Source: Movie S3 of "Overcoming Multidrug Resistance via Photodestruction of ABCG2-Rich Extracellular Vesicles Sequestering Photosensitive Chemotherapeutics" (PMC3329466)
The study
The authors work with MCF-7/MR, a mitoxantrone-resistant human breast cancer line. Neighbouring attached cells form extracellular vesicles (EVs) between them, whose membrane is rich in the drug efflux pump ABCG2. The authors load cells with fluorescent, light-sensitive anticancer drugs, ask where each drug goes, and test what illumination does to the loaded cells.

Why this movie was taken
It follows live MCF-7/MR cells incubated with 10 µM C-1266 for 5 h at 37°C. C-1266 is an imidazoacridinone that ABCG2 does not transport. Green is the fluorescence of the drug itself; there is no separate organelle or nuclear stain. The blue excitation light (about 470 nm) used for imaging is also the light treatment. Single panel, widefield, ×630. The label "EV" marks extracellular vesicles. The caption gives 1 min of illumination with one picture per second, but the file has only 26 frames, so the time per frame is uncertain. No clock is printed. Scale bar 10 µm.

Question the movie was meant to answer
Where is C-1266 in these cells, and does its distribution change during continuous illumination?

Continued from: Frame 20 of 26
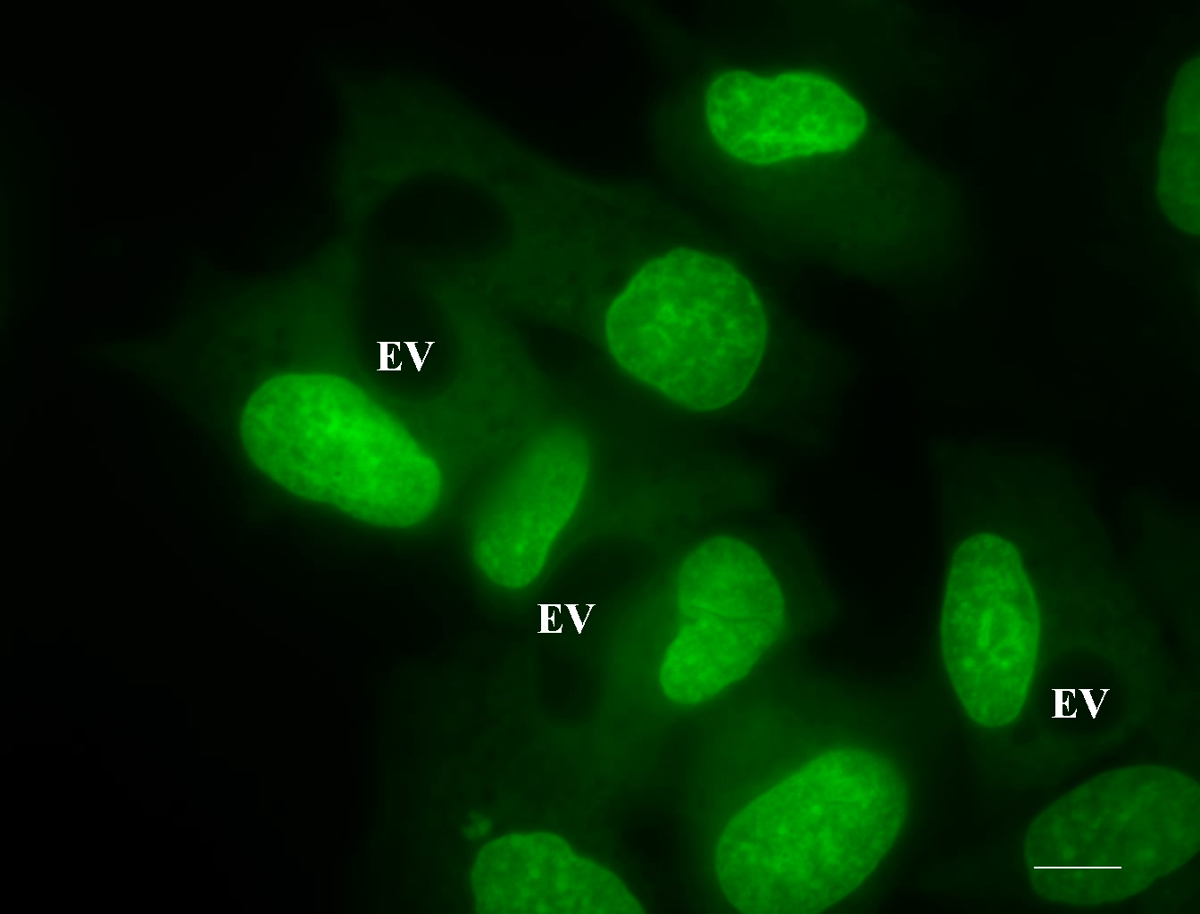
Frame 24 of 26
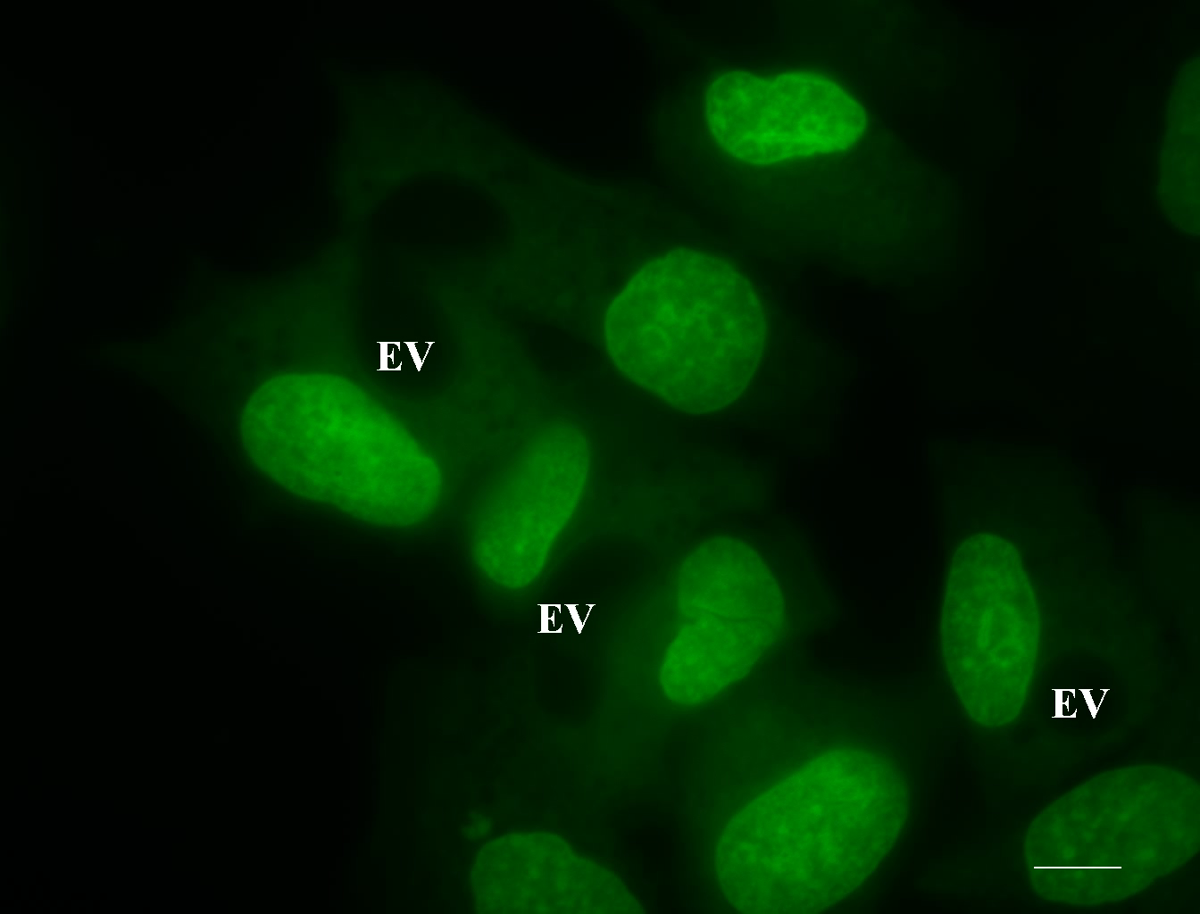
The cells are now losing fluorescence faster, with no further transfer of C-1266 between compartments. Several nuclei lose about a fifth to a quarter of their signal over these four frames, more than in the previous four, while the isolated and central cells' nuclei lose only about a tenth. Cytoplasm dims too, no vesicle refills and no EV lumen brightens, so lost nuclear signal does not reappear anywhere visible.

Bleaching probably contributes, but simple bleaching at constant light removes a fixed fraction each frame and would not speed up. Early loss may have been hidden by relief from self-quenching, or drug may be leaving chromatin and then the cells, where it would be too dilute to see. Because one nucleus keeps a steady rate, a change in lamp or timing is unlikely to explain the difference.

Nuclear mottling, rims and the ring-like pattern in the right-hand cell's nucleus stay in place as they fade, consistent with drug still bound to chromatin. The pattern softens in the round nucleus, perhaps from loss of drug signal or early chromatin change, but a slight focus drift could do the same.

The EVs are harder to make out mainly because the loaded cytoplasm around them has dimmed. Cells show no blebbing or obvious shrinkage, so drug relocation, not cell death, is what can be seen.

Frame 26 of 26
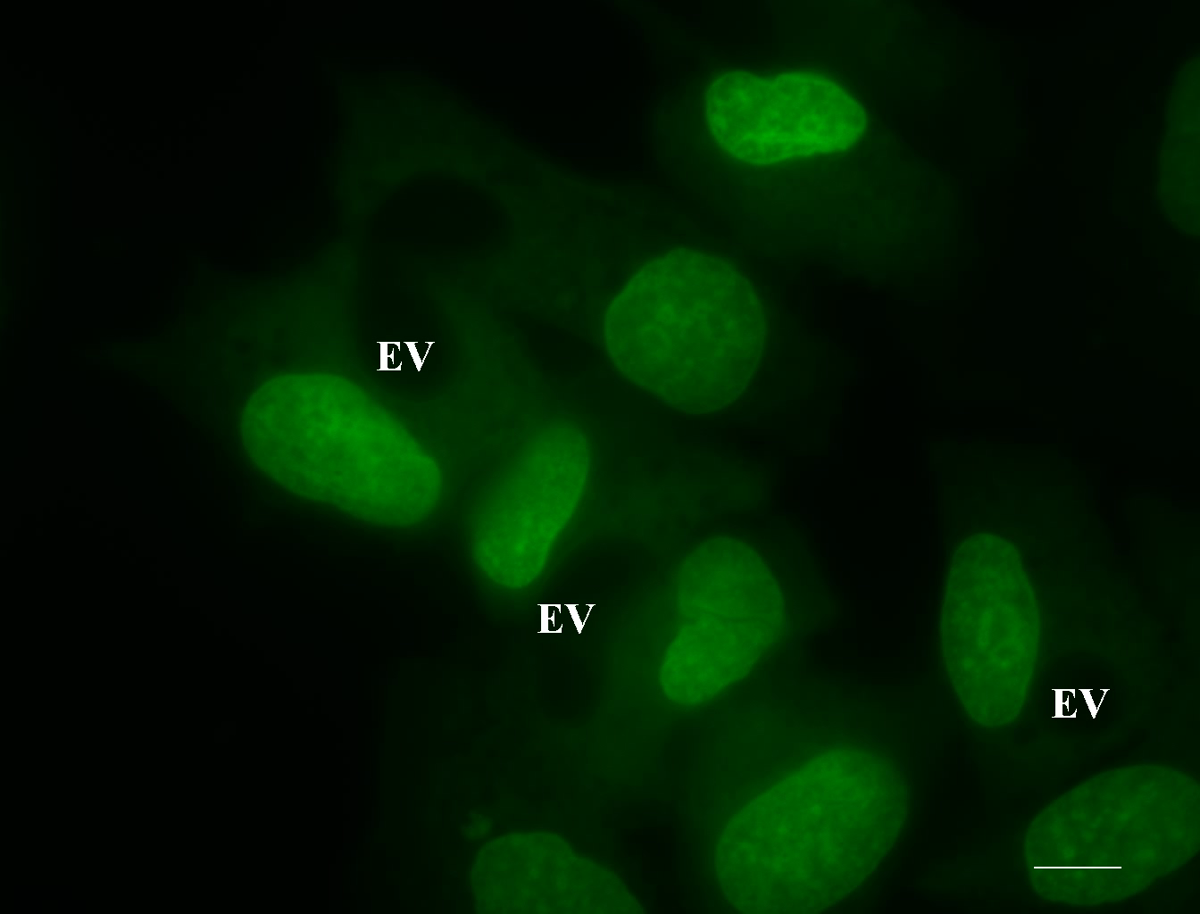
The cells end the movie without any further transfer of C-1266, but they are still dimming, and unevenly. In just two frames the round nucleus and the large one near the lower edge lose more than a fifth of their signal, whereas the central cell's nucleus keeps its steady loss of about 6%. Uniform bleaching alone would not produce this spread; unequal quenching, drug leaving some nuclei, or slight focus drift could add to it. The EV lumens stay dark, and no vesicle refills.

The round nucleus again loses most contrast in its internal rings, several others soften slightly, and the topmost nucleus keeps its sharp pattern. Focus drift across nuclei at different heights could explain this, although early chromatin change in some cells cannot be excluded. The irregular clump fades along with its neighbouring nucleus, so it is not light-resistant, but its identity stays open.

Overall, the cells first held C-1266 in cytoplasmic vesicles, probably lysosomes, and then lost it mainly to their nuclei during illumination, never visibly to the EVs. Photodamage to vesicle membranes is the likely cause, but this movie has no unilluminated control and no measure of reactive oxygen or pH. Cell outlines remain intact, so killing is not shown here.

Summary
MCF-7/MR cells concentrate C-1266 in perinuclear vesicles, probably lysosomes that trap the protonated weak base. At frame 1, these stores are full, nuclei are weakly labelled and the shared EV lumens are dark. Under the excitation light, cytoplasm and the first nuclei brighten within one frame, nuclei mostly from the side facing the vesicles. About half of the vesicles that can be followed have lost most of their contrast by frame 5, when nuclei are the brightest compartment in most cells; most have emptied by frame 8, few remain by frame 12 and no obvious round stores by frame 20. Vesicles empty individually, often within one frame and with little dependence on size. Total fluorescence rises by more than half up to frame 5, so released drug probably shines more per molecule. Nuclei keep most of the remaining signal, probably through DNA binding. The isolated cell's nucleus dims and then recovers without vesicles to feed it. From about frame 19 nuclei lose roughly 20–40% of their signal, several at an increasing rate, so simple bleaching is not the whole account. Cell outlines hold throughout. At the caption's one picture per second, most transfer takes about 5 s and near-complete emptying about 12 s; 26 frames spread over 1 min would roughly double those times. The companion files hold about one frame per picture, which favours the shorter scale.

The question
C-1266 starts in cytoplasmic vesicles, not in the EVs (frame 1), and moves mainly into nuclei during illumination, with some in cytoplasm (frames 2–12). The movie answers both descriptive parts clearly: vesicle loss with nuclear gain cannot be bleaching alone, and EV lumens stay dark through frame 26. By contrast, the transported drug C-1371 visibly fills EV lumens in companion Movie S1, and earlier work found no C-1266 accumulation in EVs (PMC3025911). The movie answers the mechanism only partly. Related imidazoacridinones accumulate in lysosomes (PMC2362878, PMC4359223), and light has been reported to rupture imidazoacridinone-loaded lysosomes (PMC4359223), but here there is no organelle marker, unilluminated control or measure of reactive oxygen or pH. Brightness depends on the drug's surroundings, so amounts are unknown. Killing is not shown.

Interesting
1. Neighbouring vesicles empty at different times, often within one frame. In the right-hand cell a large vesicle collapses as the cytoplasm beside it briefly brightens, leaving a dark round spot (frames 10–12). Drug load or membrane condition may set each threshold. The asynchrony and the burst are clear; rupture is a moderate-confidence guess. Fast imaging with galectin-3 and a pH reporter could separate rupture from loss of acidity.

2. The isolated cell's nucleus, among the first to load, falls by over a third (frames 5–9) and then recovers most of that (frames 10–19). Self-quenching of crowded drug could explain both this and the late, accelerating loss in other nuclei; confidence is low, and focus may contribute. Fluorescence-lifetime imaging in nuclei, and titrating C-1266 on DNA, would test it.

3. Several nuclei load from the vesicle-facing side and keep a gradient to frame 5, suggesting that binding slows drug spread. Confidence is fairly high, though vesicle glare adds some near-side signal. Confocal imaging after illuminating a few vesicles would test this.

4. EV lumens stay dark beside drug-containing cytoplasm. Lack of ABCG2 transport explains the absence of pumping, but a membrane-permeable drug might still diffuse in. In Movie S1, EV lumens also end up darker than the surrounding cytoplasm after C-1371 is released, so lumens may simply lack binding sites. Alternatively, the EV membrane could be a barrier; confidence in either is low. Measuring C-1266 fluorescence in buffer and with DNA, and assaying drug in EV fluid, would help.

